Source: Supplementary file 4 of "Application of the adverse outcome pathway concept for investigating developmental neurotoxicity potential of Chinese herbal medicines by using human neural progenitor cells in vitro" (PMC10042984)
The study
The authors grow human fetal cortical neural progenitor cells as free-floating 3D neurospheres, place them on a poly-D-lysine/laminin-coated surface without growth factors, and test how extracts of two herbal medicines, Lei Gong Teng (LGT) and Tian Ma, act on neurodevelopmental processes.

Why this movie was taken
It is one of four time-lapse videos of plated neurospheres made for the LGT part of the work. The file has no descriptive caption and no label in the frames; from the file order it is probably a sphere in LGT, perhaps 0.01 mg/mL, but the condition is unsure. A single sphere is seen in transmitted light, with no fluorescent marker, on a widefield system with a 10x air objective. Images were taken every 5 min over a stated 24 h; the file has 258 frames. No clock or scale bar is printed.

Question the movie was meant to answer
How do the cells of a plated sphere attach to and move on the coated surface under this condition?

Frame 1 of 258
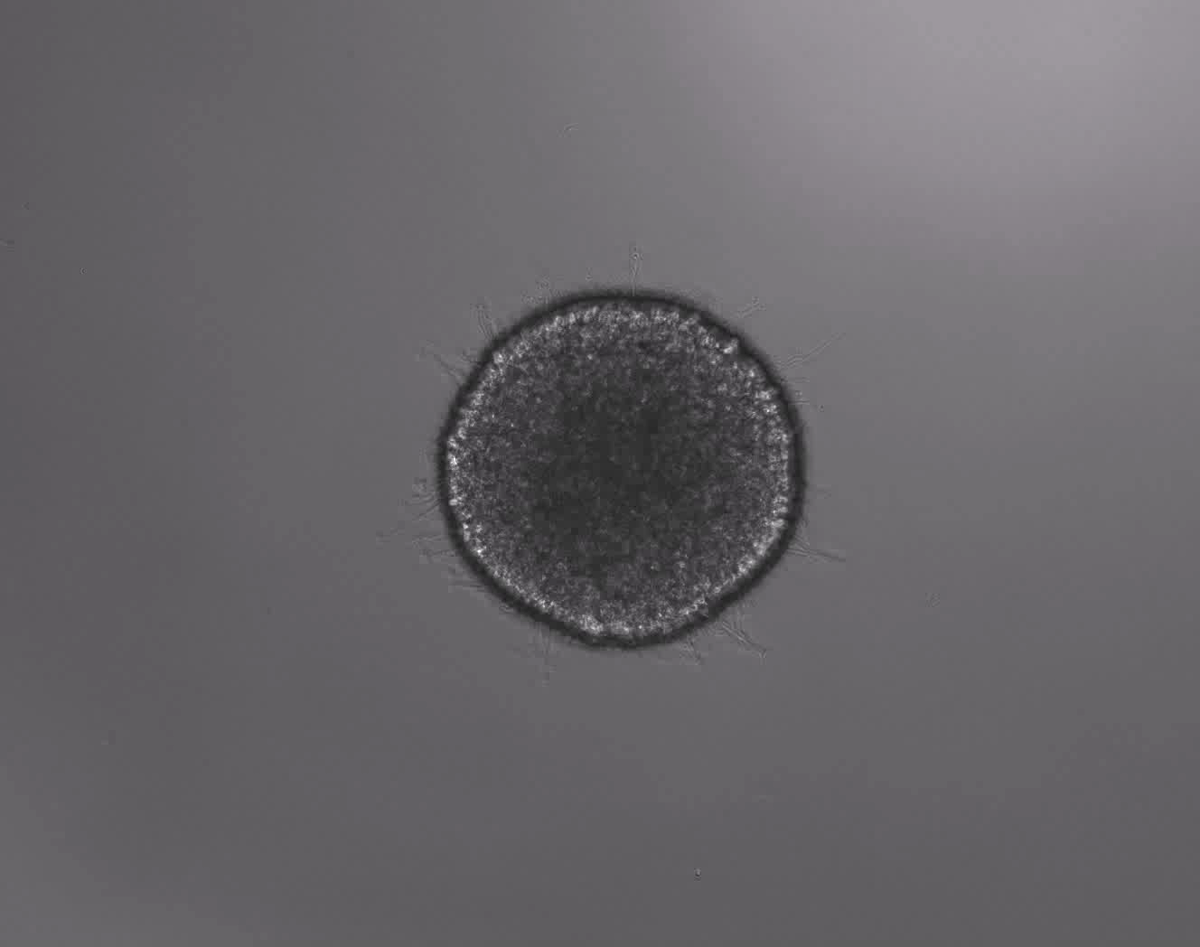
This neurosphere is a ball of human cortical progenitors held together by cell-cell adhesion. Its many cell layers scatter transmitted light, so the core looks dark and individual cells can be told apart only near the rim. In other work with these cultures, removing growth factors favours differentiation. Laminin gives the cells a ligand for integrins, while poly-D-lysine helps them stick by charge. Radial glia-like cells usually leave first, extending actin-driven processes that grip the laminin and then pulling their bodies outward, and young neurons follow, often along those glial processes. The experiment asks whether this sequence of adhesion, extension and migration runs normally, probably under Lei Gong Teng extract, although the condition is not confirmed.

The sphere has already begun to attach. Cells at its edge have sent fine processes out all around it, some single and some in small clusters, the longest reaching roughly a sixth of the sphere's diameter. Some seem to end in small swellings, perhaps growth cone-like tips exploring the laminin. Almost no cell bodies lie clearly outside the smooth, round border, so outreach has started but migration has barely begun. Shape alone cannot say whether these processes are glial or neuronal.

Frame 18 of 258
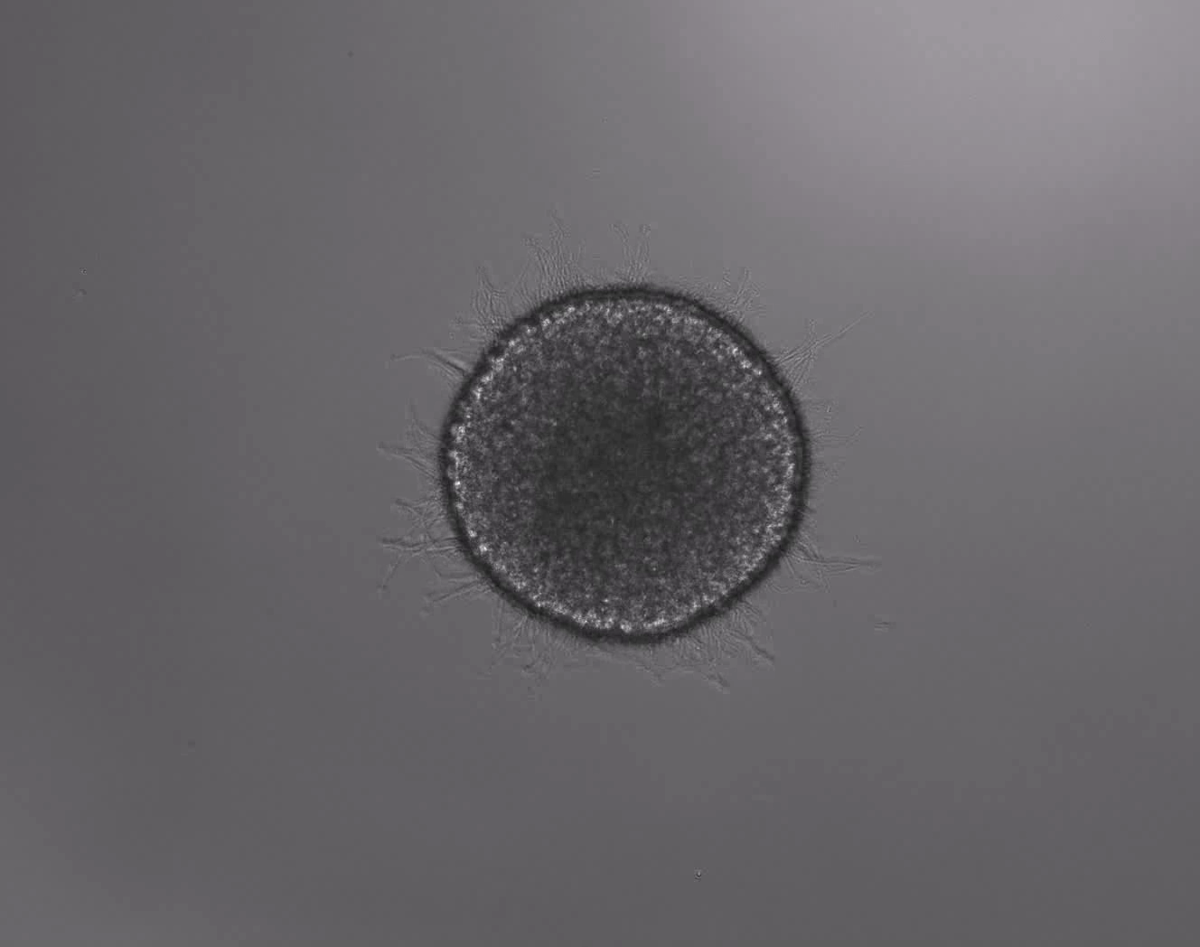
Cells at the sphere's edge are now anchoring it more widely to the laminin, because over these 85 minutes or so more of them have extended processes and the existing ones have lengthened. Stretches of rim that were nearly bare now carry fans of roughly parallel processes, and the longest reach about a quarter of the sphere's diameter. If the sphere is near 0.3 mm, as is usual in this assay, the leading tips gained very roughly 20 µm per hour. The build-up is gradual, which fits neighbouring rim cells joining in as they contact the coating.

Several processes divide or splay near their ends, probably as actin-driven protrusions test the surface and integrin adhesions hold some of them. The cell mass keeps its round outline and size, with no clear migration of cell bodies, so cell-cell adhesion still holds it together while outgrowth proceeds. Whatever the condition, it has not blocked attachment or early extension.

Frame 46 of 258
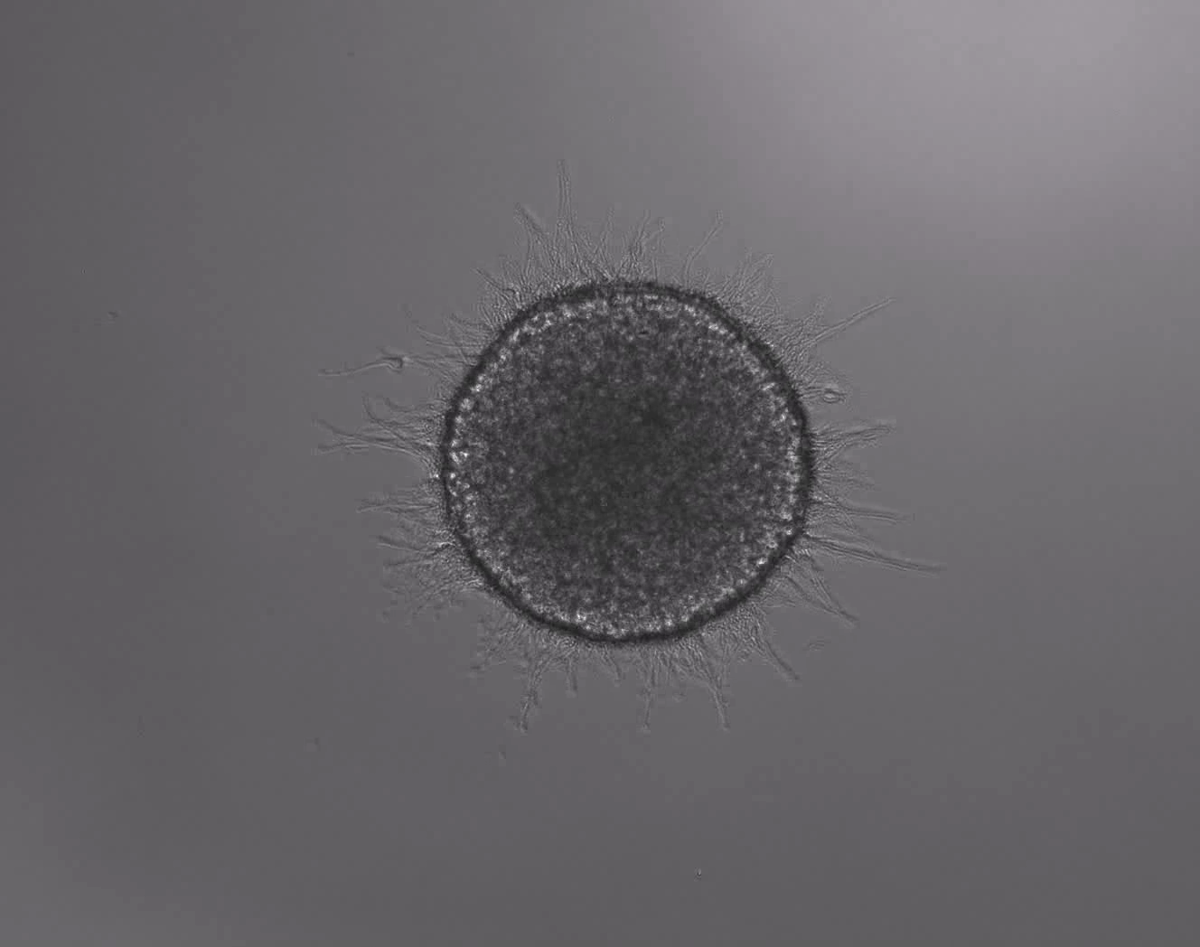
The first cells are now leaving the sphere, so the system is moving from anchoring to migration. Beside one flank, a cell body emerges along an established process and glides steadily outward, its leading process still extended ahead. By now it sits about a fifth of a sphere diameter from the rim, having moved at very roughly 30 µm per hour if the sphere is near 0.3 mm. This fits a cell gripping laminin at its front while actomyosin contraction pulls the body forward, though neither is visible here. On the opposite flank, a second rounded body has appeared just outside the rim, late in the interval.

Meanwhile rim cells have filled most remaining gaps with radial processes. The longest now exceed a third of the diameter, with tips advancing at about the earlier rate, so extension is not stalling. The core keeps its size and the rim is only slightly rougher, so most cells still adhere to one another.

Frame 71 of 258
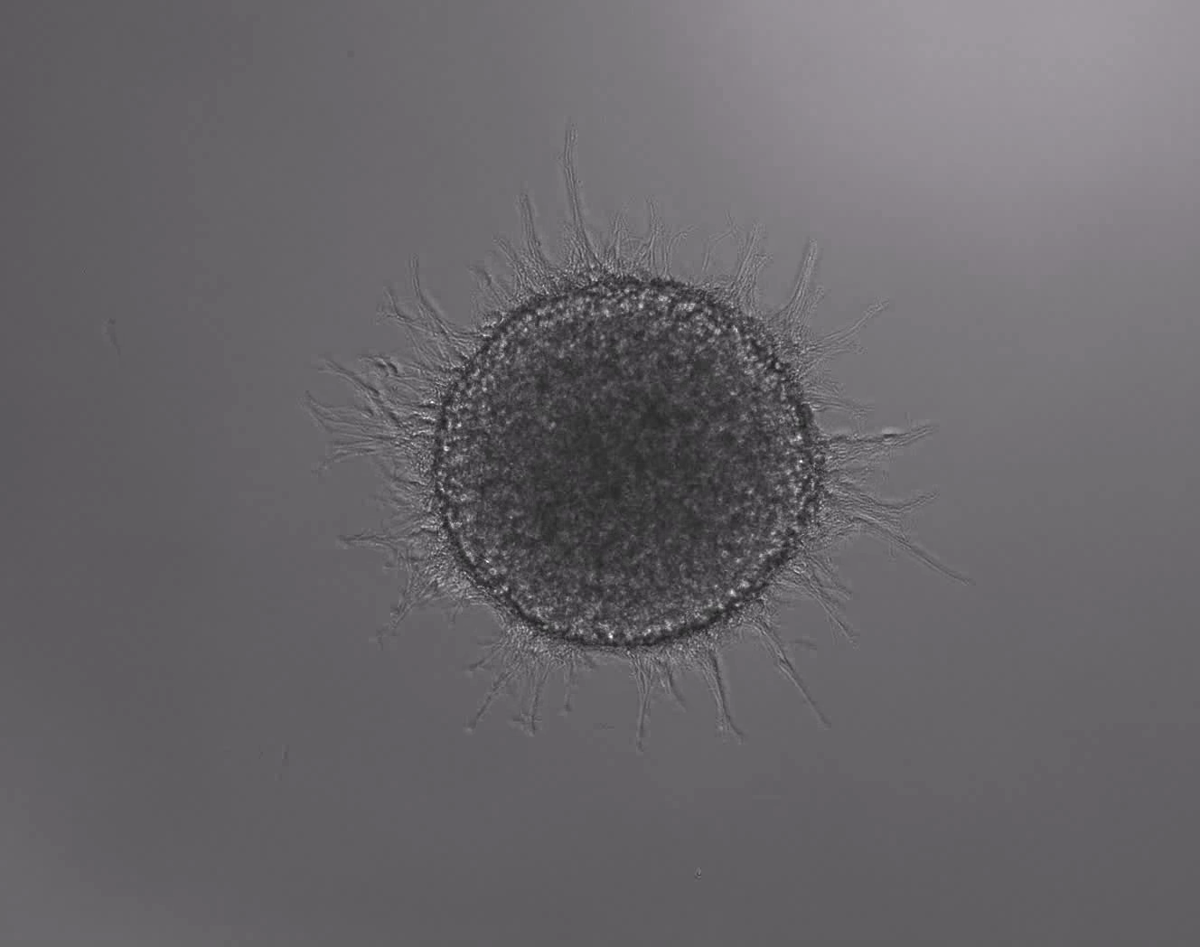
The sphere is starting to loosen at its edge, so the surface cells are shifting from reaching outward to spreading onto the laminin. Over about two hours its smooth, sharp border becomes uneven and granular, although the mass widens by only 2–3%. This probably reflects basal rim cells being pulled outward by their anchored processes while cell-cell adhesion still holds the core. Some flattening is also likely.

Migration is uneven. The first cell to leave stops and loses the link to its long leading process, so it has probably lost traction at its front. On the opposite flank, the rounded body seen earlier lies against a spindle-shaped one. At about 4.5 h it comes away from that neighbour, crosses the gap to the next long process within about 20 minutes, flattens onto it and moves outward along it at roughly 30 µm per hour, assuming a 0.3 mm sphere. The spindle-shaped body is left behind and sinks back into the rim. Two touching cells may have parted, or one may have divided; the outlines do not decide. A migrant can thus switch to another cell's process as a track.

The longest tips still advance, now at about 10–20 µm per hour, and other processes thicken or gather into bundles.

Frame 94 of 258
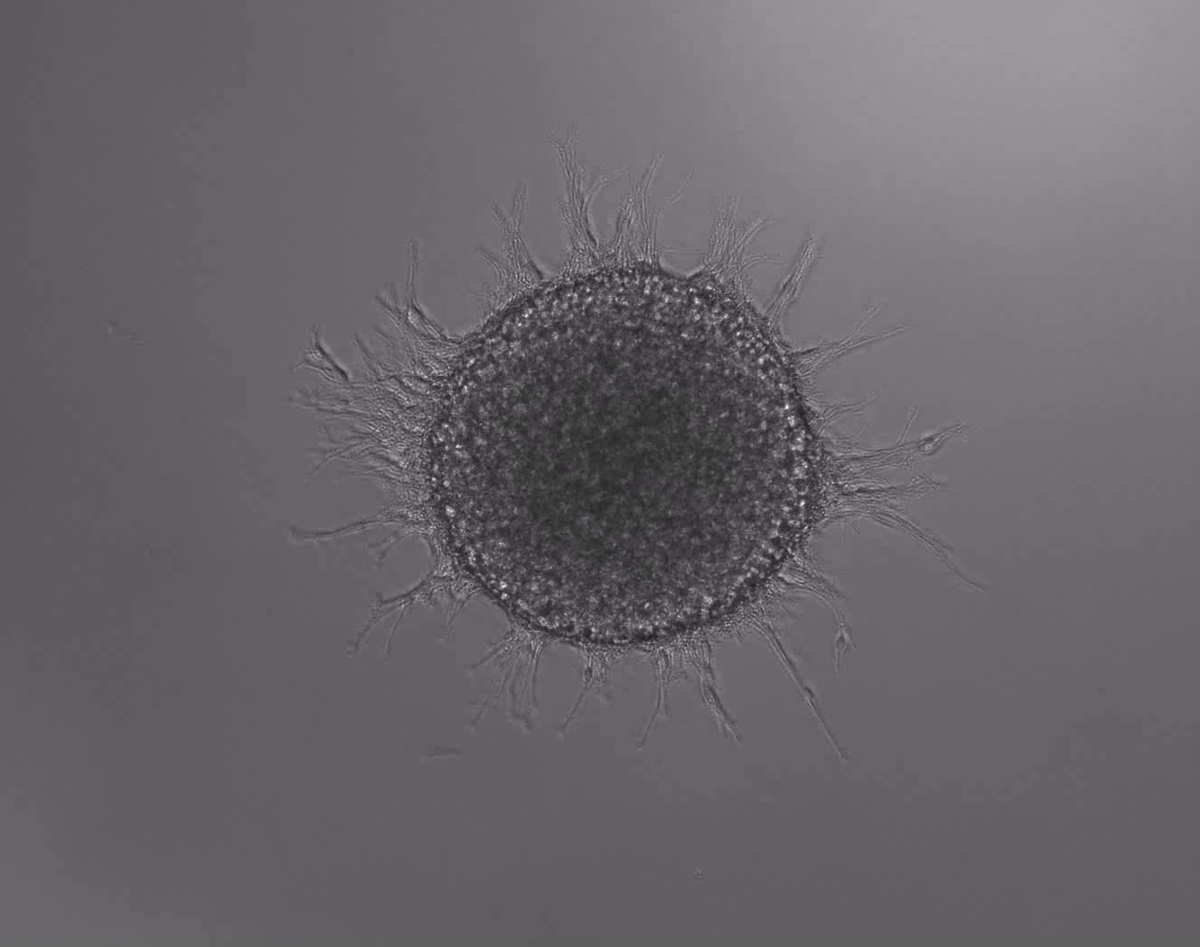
Rim cells are reorganising their outgrowth from an even fringe into discrete bundles, which now seem to pull on the sphere. Over nearly two hours, many fine processes converge into tufts with barer gaps between them. The border bows inward between some tufts and draws out at their bases, as expected if anchored processes transmit actomyosin tension to cells still adhering to one another. The mass widens only 1–2% more, so the core remains cohesive.

The leader changes on the first flank. The early leaver rounds up for about half an hour, does not advance, and is gradually covered by the growing outgrowth. A second cell moves out along the neighbouring process at roughly 20 µm per hour (assuming a 0.3 mm sphere) and overtakes it. As it passes, a smaller body runs from the early leaver onto this process; it could be a daughter, another cell or a shed piece. Being first out therefore does not commit a cell to dispersal.

The cell on the opposite flank slows to about half its earlier speed and rounds up late. It may be repolarising or preparing to divide, but no division is visible. Another small body appears near the tip of a neighbouring process.

Tip growth is now selective: some processes gain 15–20 µm per hour, while the longest earlier one stalls or slightly retracts.

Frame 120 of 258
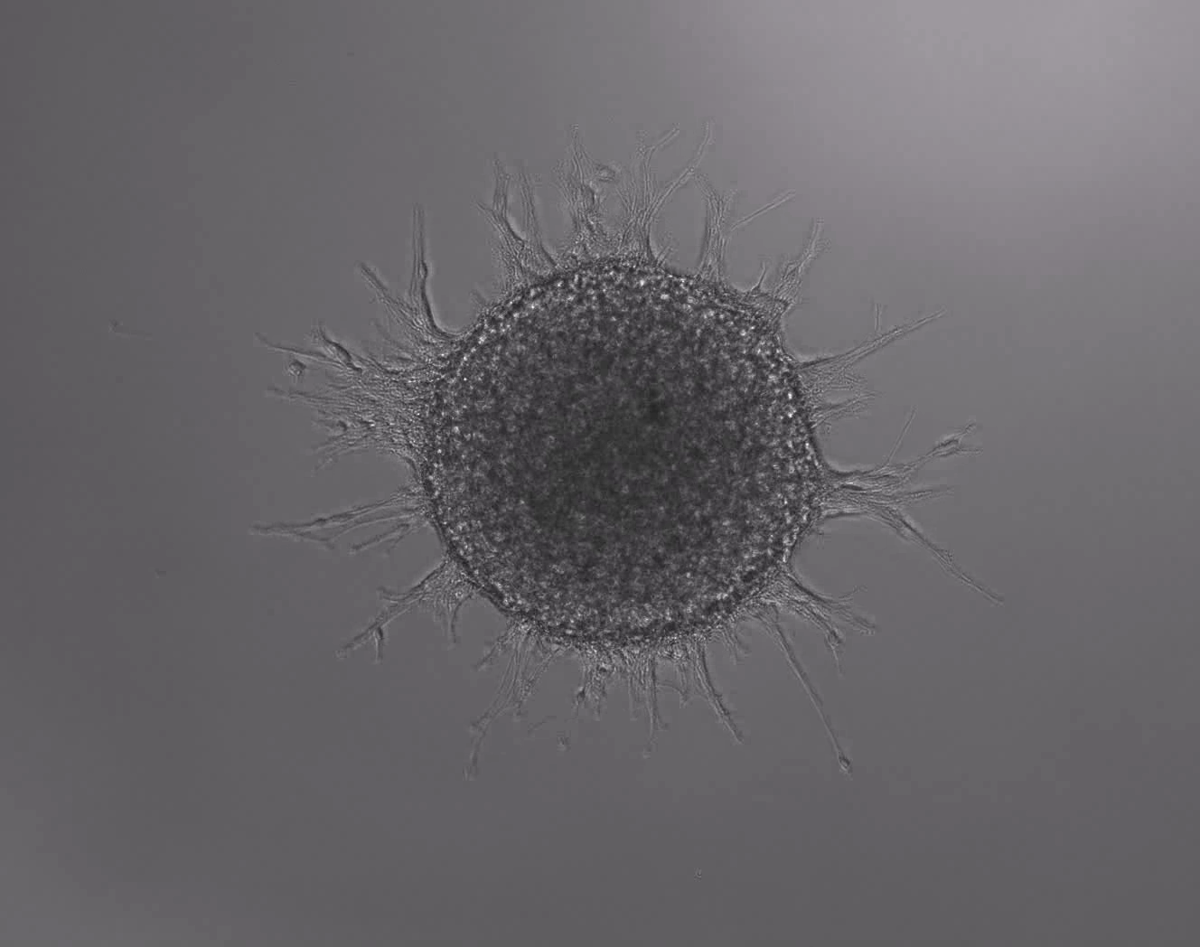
Outgrowth is consolidating into fewer, thicker bundles that cells use as tracks, while the sphere stays intact. Over just over two hours, processes on one flank merge into a taut cable with a bare, inward-curving border beside it. This supports the earlier idea of tension along anchored bundles. The mass no longer widens measurably, so cell-cell adhesion probably still resists dispersal.

Single cells advance slowly. The cell that rounded up elongates again and moves outward at about 10 µm per hour (assuming a 0.3 mm sphere) with no visible division, which favours repolarisation. On the flank of the first leaver, a body emerges at about 8.5 h from among those already lying along the leading bundle and slides out along a side branch at roughly 15 µm per hour. Late in the interval it leaves that branch and balls up between two bundles, held by a thin process. No division is seen as it emerges, so it is probably a second migrant. Elsewhere, a body that has travelled to a bundle tip rounds up late, perhaps losing grip or entering mitosis.

Some tips still gain 10–20 µm per hour, but others hardly move, so growth remains selective rather than generally arrested.

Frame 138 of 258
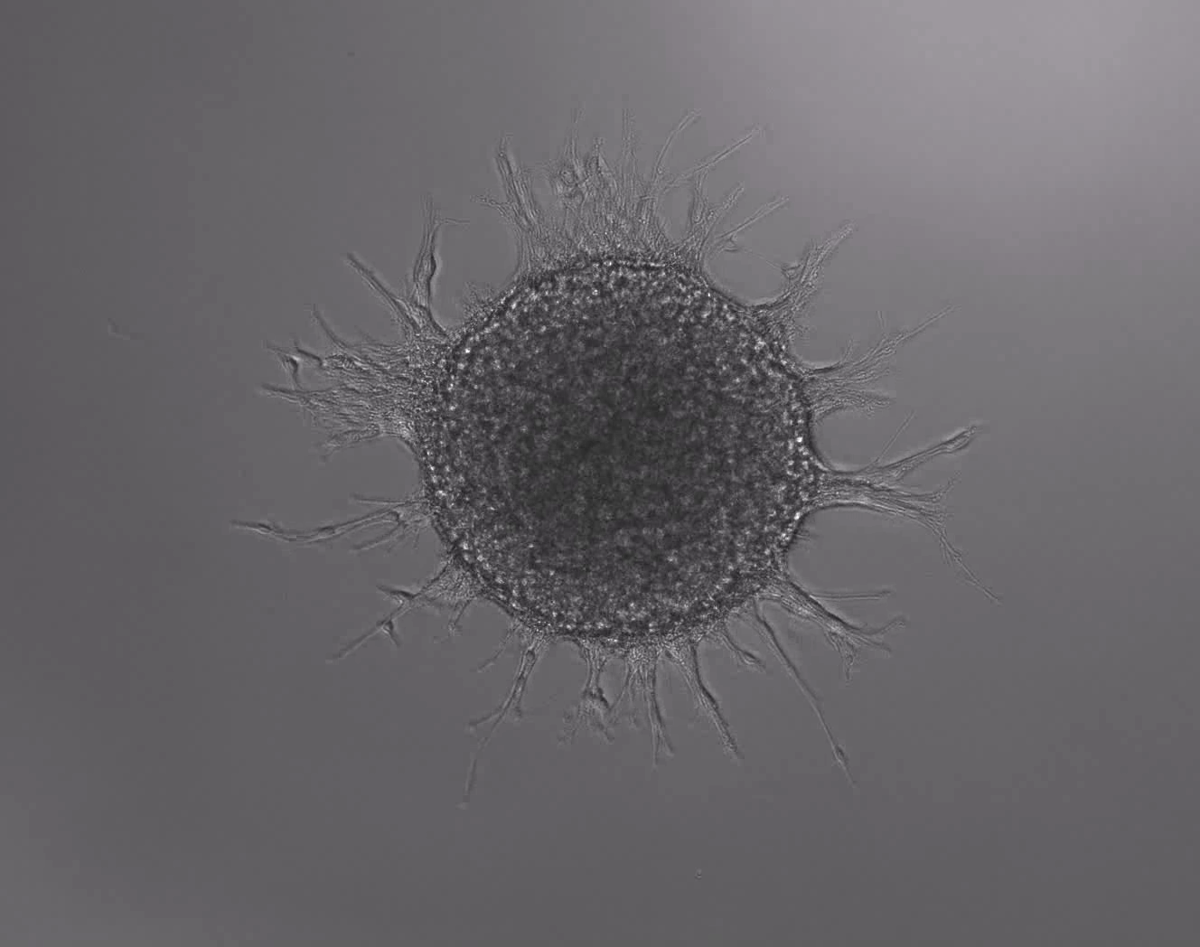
The outgrowth is maturing rather than spreading, as rim cells keep gathering their processes into separate bundles while most cells stay in the sphere. Over 90 minutes, the processes along the lower rim condense into thicker spokes with bare gaps between them. At the opposite pole, new fine processes instead fill in a broad fan, so recruitment has not ended. The mass keeps its size, and its border still bows inward between bundle bases, as expected if tension and cell-cell adhesion remain in balance.

Bodies that looked rounded at bundle tips elongate again with no division visible. On the first leaver's flank, the outer balled-up cell re-spreads within minutes and stretches as a bridge between two bundles. The body behind it stays round for about 50 minutes before re-elongating. This favours brief loss of grip followed by re-spreading, and shows that a single cell can link bundles. These bodies gain little distance. Late in the interval, a long straight process becomes thicker and kinked, perhaps because a cell is entering it or its tension has relaxed.

Several tips still gain roughly 10–20 µm per hour (assuming a 0.3 mm sphere), while others barely move. Extension therefore continues, but cell-body migration remains sparse.

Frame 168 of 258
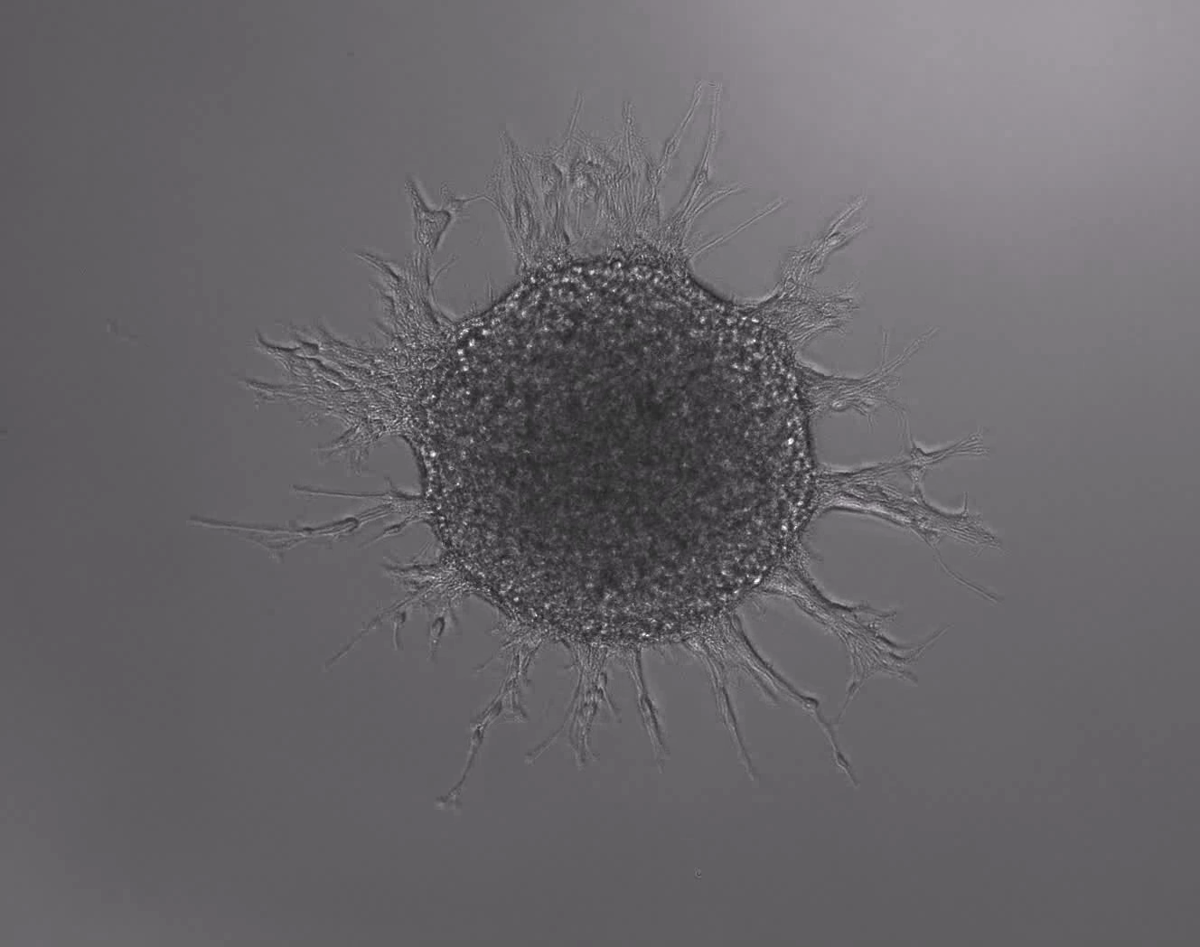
Neighbouring bundles are now linking sideways, so the outgrowth is becoming a tensioned network while the sphere stays cohesive. Over two and a half hours, side branches on one flank join two arms of a forked bundle, with curved edges spanning the gaps between them. Curved free edges like these are expected where contractile processes pull between adhesion points. The long process that kinked earlier now bends sharply, with a thick inner segment and a fine branch apparently reaching the next bundle. Sideways pull therefore becomes as plausible as simple slackening, though a cell entering the process could also thicken it.

The sphere's border is more angular, with straighter or inward-curving stretches between bundle bases, yet its width hardly changes. Cell-cell adhesion still seems to balance traction. Bundles thicken and a few elongated bodies lie along them or just outside the rim, suggesting slow cell entry without mass dispersal. Some tips still gain roughly 10–15 µm per hour (assuming a 0.3 mm sphere), while others stay put.

